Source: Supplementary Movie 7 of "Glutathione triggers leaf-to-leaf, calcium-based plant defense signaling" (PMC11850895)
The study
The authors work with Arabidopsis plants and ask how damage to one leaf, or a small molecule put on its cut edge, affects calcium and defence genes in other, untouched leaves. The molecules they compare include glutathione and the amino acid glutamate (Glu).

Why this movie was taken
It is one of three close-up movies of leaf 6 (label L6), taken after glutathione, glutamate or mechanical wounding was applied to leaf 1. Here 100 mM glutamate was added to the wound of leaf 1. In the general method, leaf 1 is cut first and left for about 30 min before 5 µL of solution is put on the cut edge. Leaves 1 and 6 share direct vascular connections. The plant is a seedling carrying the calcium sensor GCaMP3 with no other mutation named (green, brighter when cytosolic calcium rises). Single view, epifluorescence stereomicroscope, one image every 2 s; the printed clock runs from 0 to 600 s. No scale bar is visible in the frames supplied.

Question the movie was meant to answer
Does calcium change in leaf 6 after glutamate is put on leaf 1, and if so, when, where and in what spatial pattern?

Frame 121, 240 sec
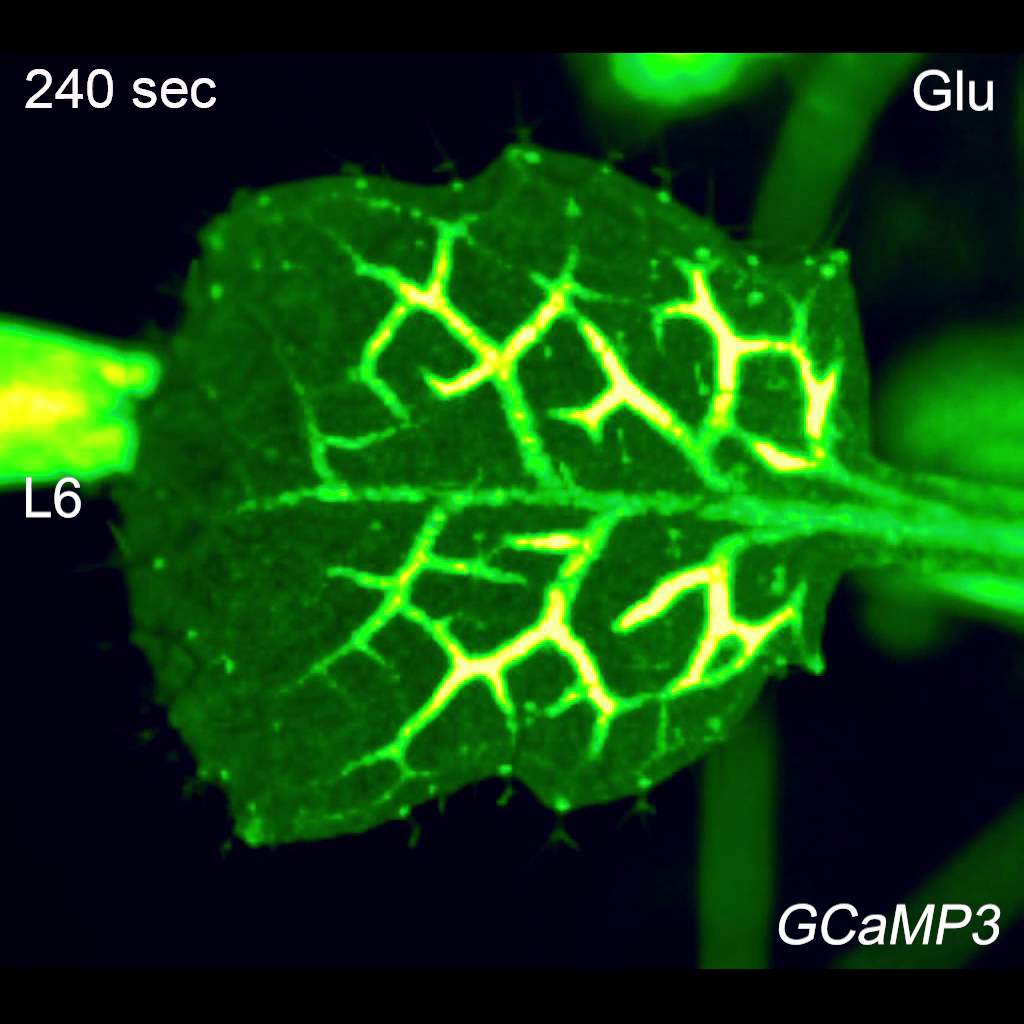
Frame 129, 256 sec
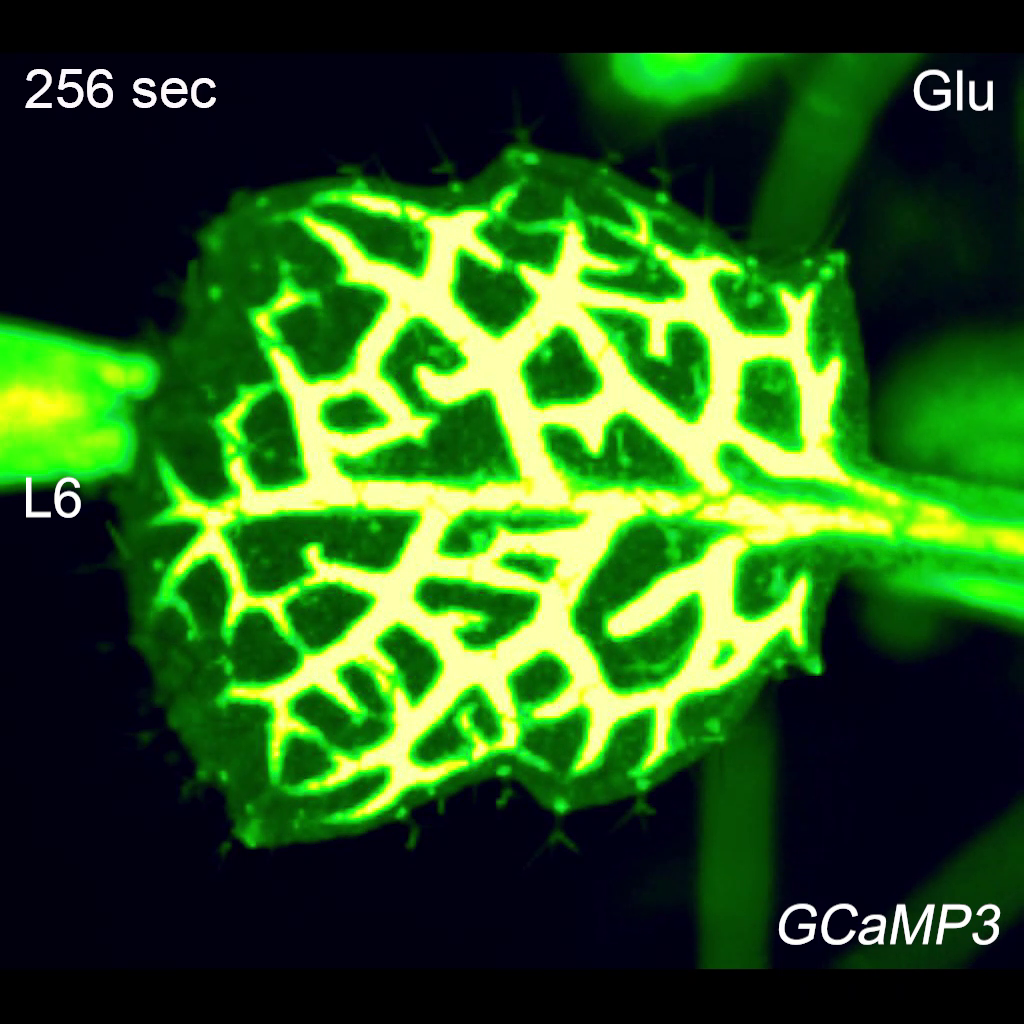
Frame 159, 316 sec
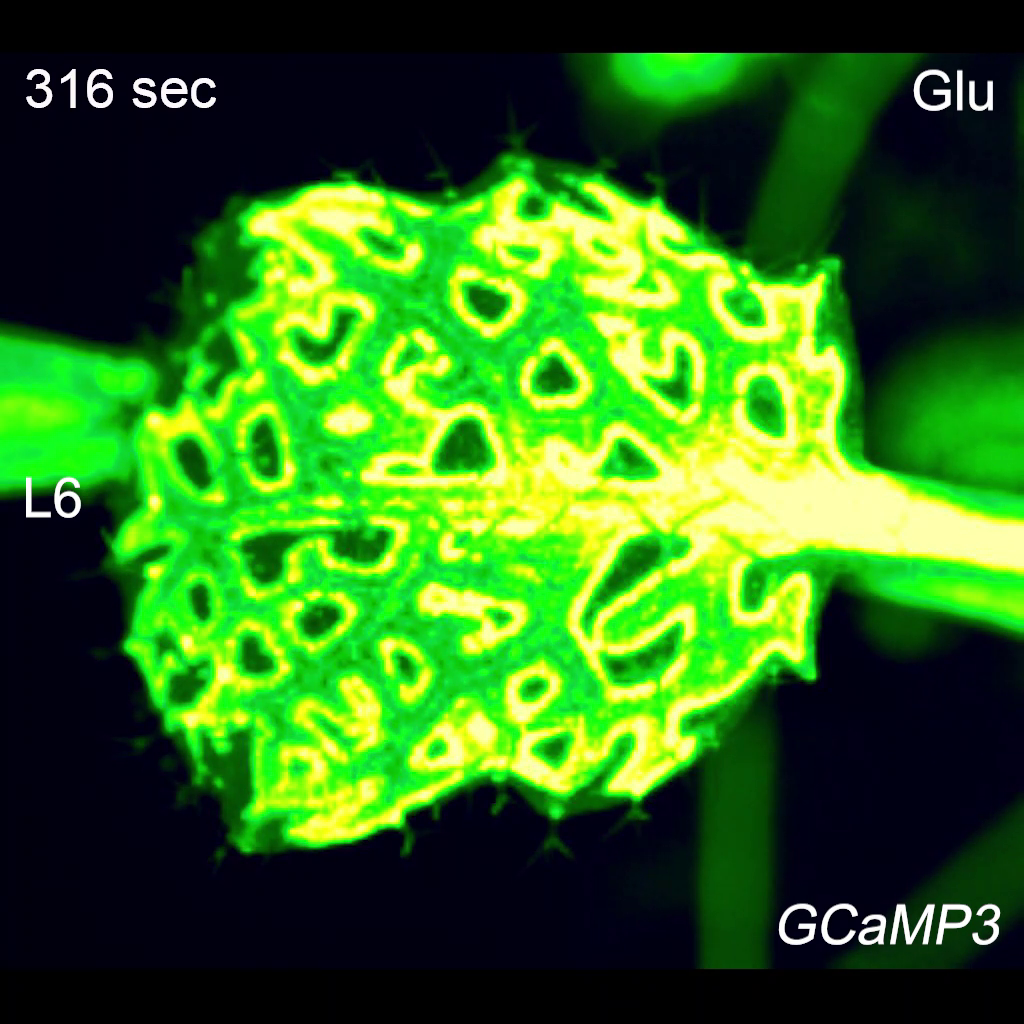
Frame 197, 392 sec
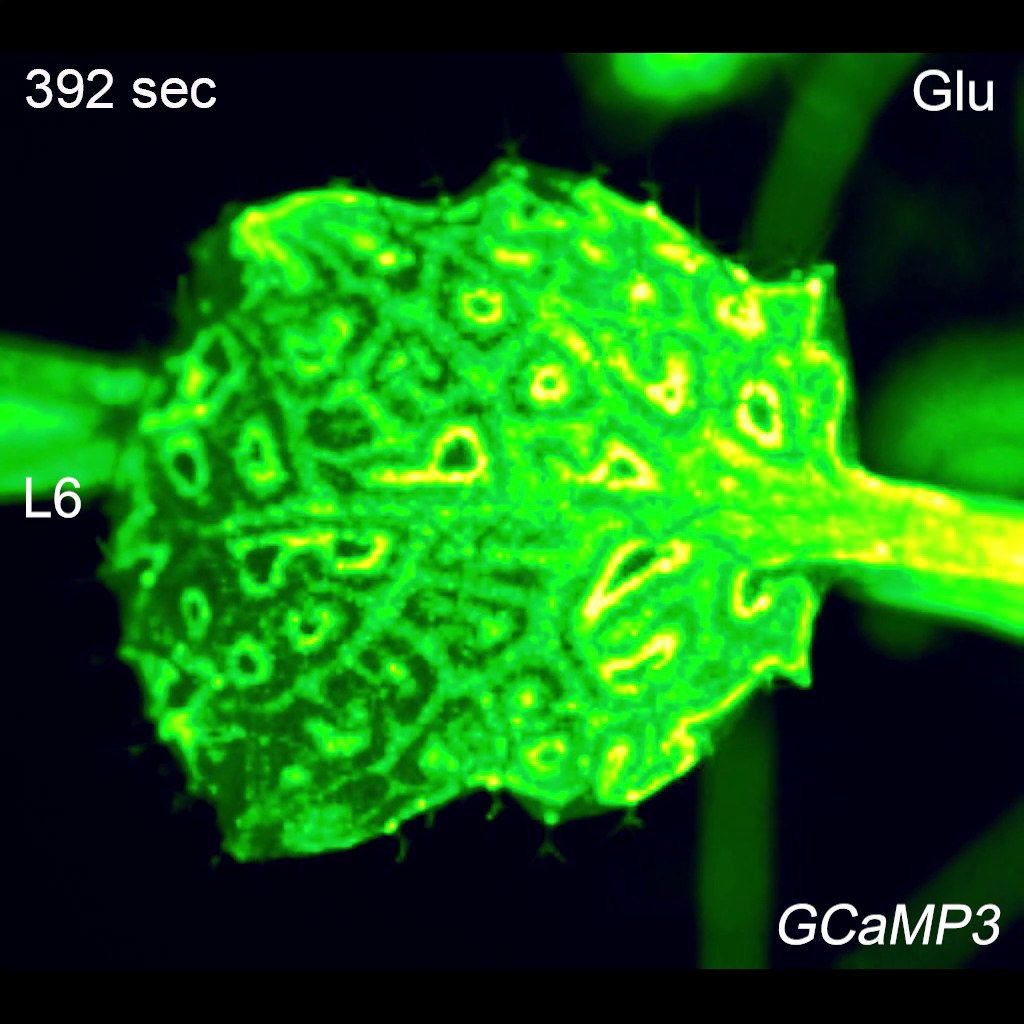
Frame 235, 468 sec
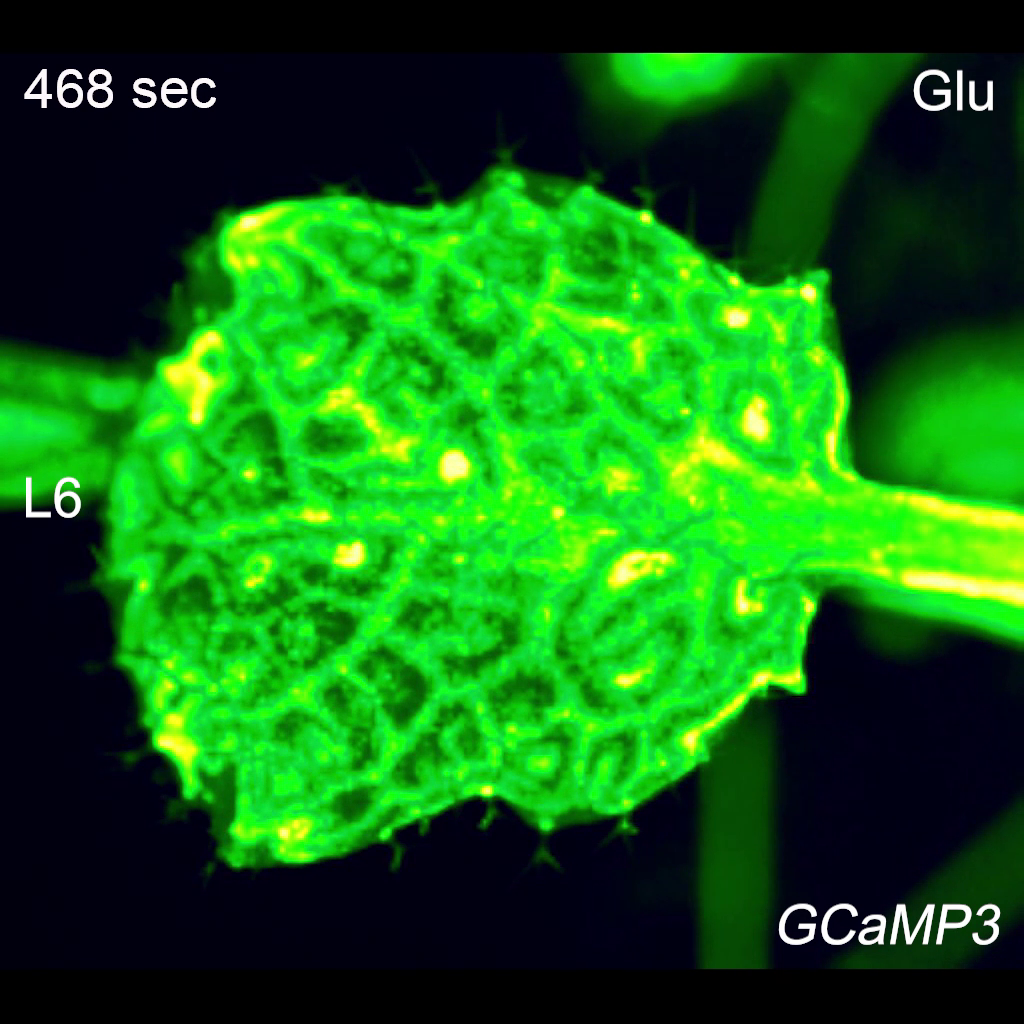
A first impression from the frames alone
Mesophyll calcium closes on island centres as bright rings that stay bright to the end. Seen: lit zones widen from the veins, then become narrow bright rings around dim islands as the tissue behind recovers (about 276-316 s). Many rings shrink to points over the next 100-150 s, and several end as intense spots, such as the mid-blade one near 444-468 s. Known: wound calcium signals in Arabidopsis leave the veins for surrounding tissue. Inference: a front that stays bright over distance, with recovery behind it, looks more like a self-renewing pulse than an activator that simply dilutes as it diffuses. Converging geometry could also concentrate a diffusing activator, and display saturation limits amplitude comparison. The vein sweep takes about 20-30 s and the islands take minutes, so there seem to be two transport modes.

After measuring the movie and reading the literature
Slowing calcium rings close between leaf veins
After glutamate is put on one leaf, calcium in a distant leaf spreads out from the veins as rings that at first slow down roughly as a diffusing chemical would, then close more quickly and look brighter where they meet between the veins.

The first reader saw calcium rings closing on tissue islands and read them as a self-renewing pulse. The test against that comes first: a constant-speed relay does not fit. Of 21 enclosed islands still open at 334 s, 20 had slowed. Median front speed fell from 0.71 to 0.13 px/s, roughly 3.4 to 0.6 um/s, and distance grew as about the square root of delay at five thresholds. Larger islands took disproportionately longer to close: exponent 1.58 (1.28-1.78), against 0.95 for simulated relay and 1.41-1.78 for simulated diffusion on the same veins.

The rings themselves are real. Clipping reaches 27% of the leaf at 268 s but under 1% from 360 s. They recur in wounding and, less cleanly, GSH movies. They were not seen in 8 whole-plant frames of GSH on glr3.3, a weak control.

'Stay bright to the end' is partly right. Peaks are dimmer farther from veins overall, but only 11 of 18 islands dimmed between early and mid-transit, and 17 of 18 were brighter at closure. That flare needs no amplifier: diffusion with adaptation gave none without blur and, with 19-38 um blur, gave it in 5/14 to 16/16 simulated islands. Recovery behind the front is likewise expected from an adapting response (inference).

Several measurements go against plain diffusion. Eight of nine islands open at 410 s had sped up again. From 290 s a linear advance fits better than a restarted square law; larger islands alone give exponent 1.29; the fitted diffusion constant is low; held-out prediction is only modestly better than relay. Six of the eight islands that sped up lie in the tip half, which shows a second calcium rise from about 392 s. A two-stage process is therefore not excluded.

The source paper shows the rings in Supplementary Fig. 12 without describing them and plots a dip and second rise for wounding in Fig. 1g. Bellandi et al. 2022 already describe slowing 'distal' waves leaving veins, including after 100 mM glutamate, and attribute them to amino acid diffusion.

Seen: slowing, closing rings in one Glu leaf. Untested: which molecule or pressure carries them. What is left is the late speed-up, counted in one movie only; raw linear data, more leaves and a glutamate sensor would be needed to test it.

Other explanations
(1) Constant-speed self-renewing relay throughout, about 4%. Against: slowing in 20/21 islands; closing exponent interval excludes 0.95.

(2) Two stages, early diffusion then slow relay at about 0.13 px/s (0.6 um/s), about 16%. For: speed stops falling and rises in 8/9 islands; linear advance fits better after 290 s; exponent 1.29 for larger islands, and 1.33 (0.97-1.62) from 302 s. Against: the square-law test restarts diffusion and is unfair to it; exponent from 290 s is above 1. Not excluded.

(3) Pressure (poroelastic) diffusion from veins, about 10%: also slows as a square root. GLR3.3 dependence of the leaf-6 rise (Supplementary Fig. 10, n=6 glr3.3) does not separate it from chemical diffusion.

(4) Clipping as the cause of rings: rejected after about 340 s.

(5) A second leaf-wide calcium rise reviving late fronts (can add to any of the above): in this leaf the tip half dims to rank 153 at 392 s and climbs to 214 by 472 s. Of the 8 islands that sped up, 6 lie in the tip half (x<400), so this is a strong candidate for the speed-up. The paper plots a dip and second rise for wounding (Fig. 1g, n=14) and for Glu on glr3.6 (Supplementary Fig. 10b, n=3).

(6) Blur merging ring walls: sufficient in simulation for most of the flare's direction, not shown for its size.

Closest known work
Nearest: PMC9586480 (Bellandi et al. 2022, opened). It separates fast vascular waves from slower 'distal waves' leaving veins into surrounding tissue, including after 100 mM Glu on previously cut cotyledons (n=10). Distal waves have a travelling peak that slows, match an apoplastic glutamate front, and are unchanged by closing plasmodesmata; the paper attributes them to diffusion. Exponent 0.494 and D 116 um2/s are for the local wound glutamate front. Same: travelling peak, slowing, two transport modes. Left as new, in the passages read: closure on enclosed islands, late speed-up, brighter closure.

PMC12411437 (2025, opened): calcium spreads from systemic-leaf veins 'to fully traverse the tissue between the veins'; shorter in cngc2 and cngc4. Measures reach, not speed.

PMC12054841 (2025, opened): model of elicitor or pressure diffusion.

PMC11850895: the source, opened. PMC5601289, PMC9923213: search only.

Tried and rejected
Plain green channel: saturates, so replaced by a colour-map rank. Exponents in other movies: Movie 6 gave 0.65-0.66; Movie 8 (1.1, 0.72) and Movie 2 (0.33, 0.27) disagree with 0.5 but are limited by the 2 s interval and a dip and second rise. Falling speed in Movies 8 and 2 is also not monotonic (0.15 then 0.40; 0.18 then 0.33 px/s). Patch registration fails on moving rings; a smooth whole-leaf shift was used, leaving errors of a few pixels in the tip. Delay falls beyond about 40 px because some veinlets are missing from the source map. Diffusion fits: train and test rankings disagree, so the fitted D is not trusted. Flare as proof of amplification: dropped after the blur simulation.

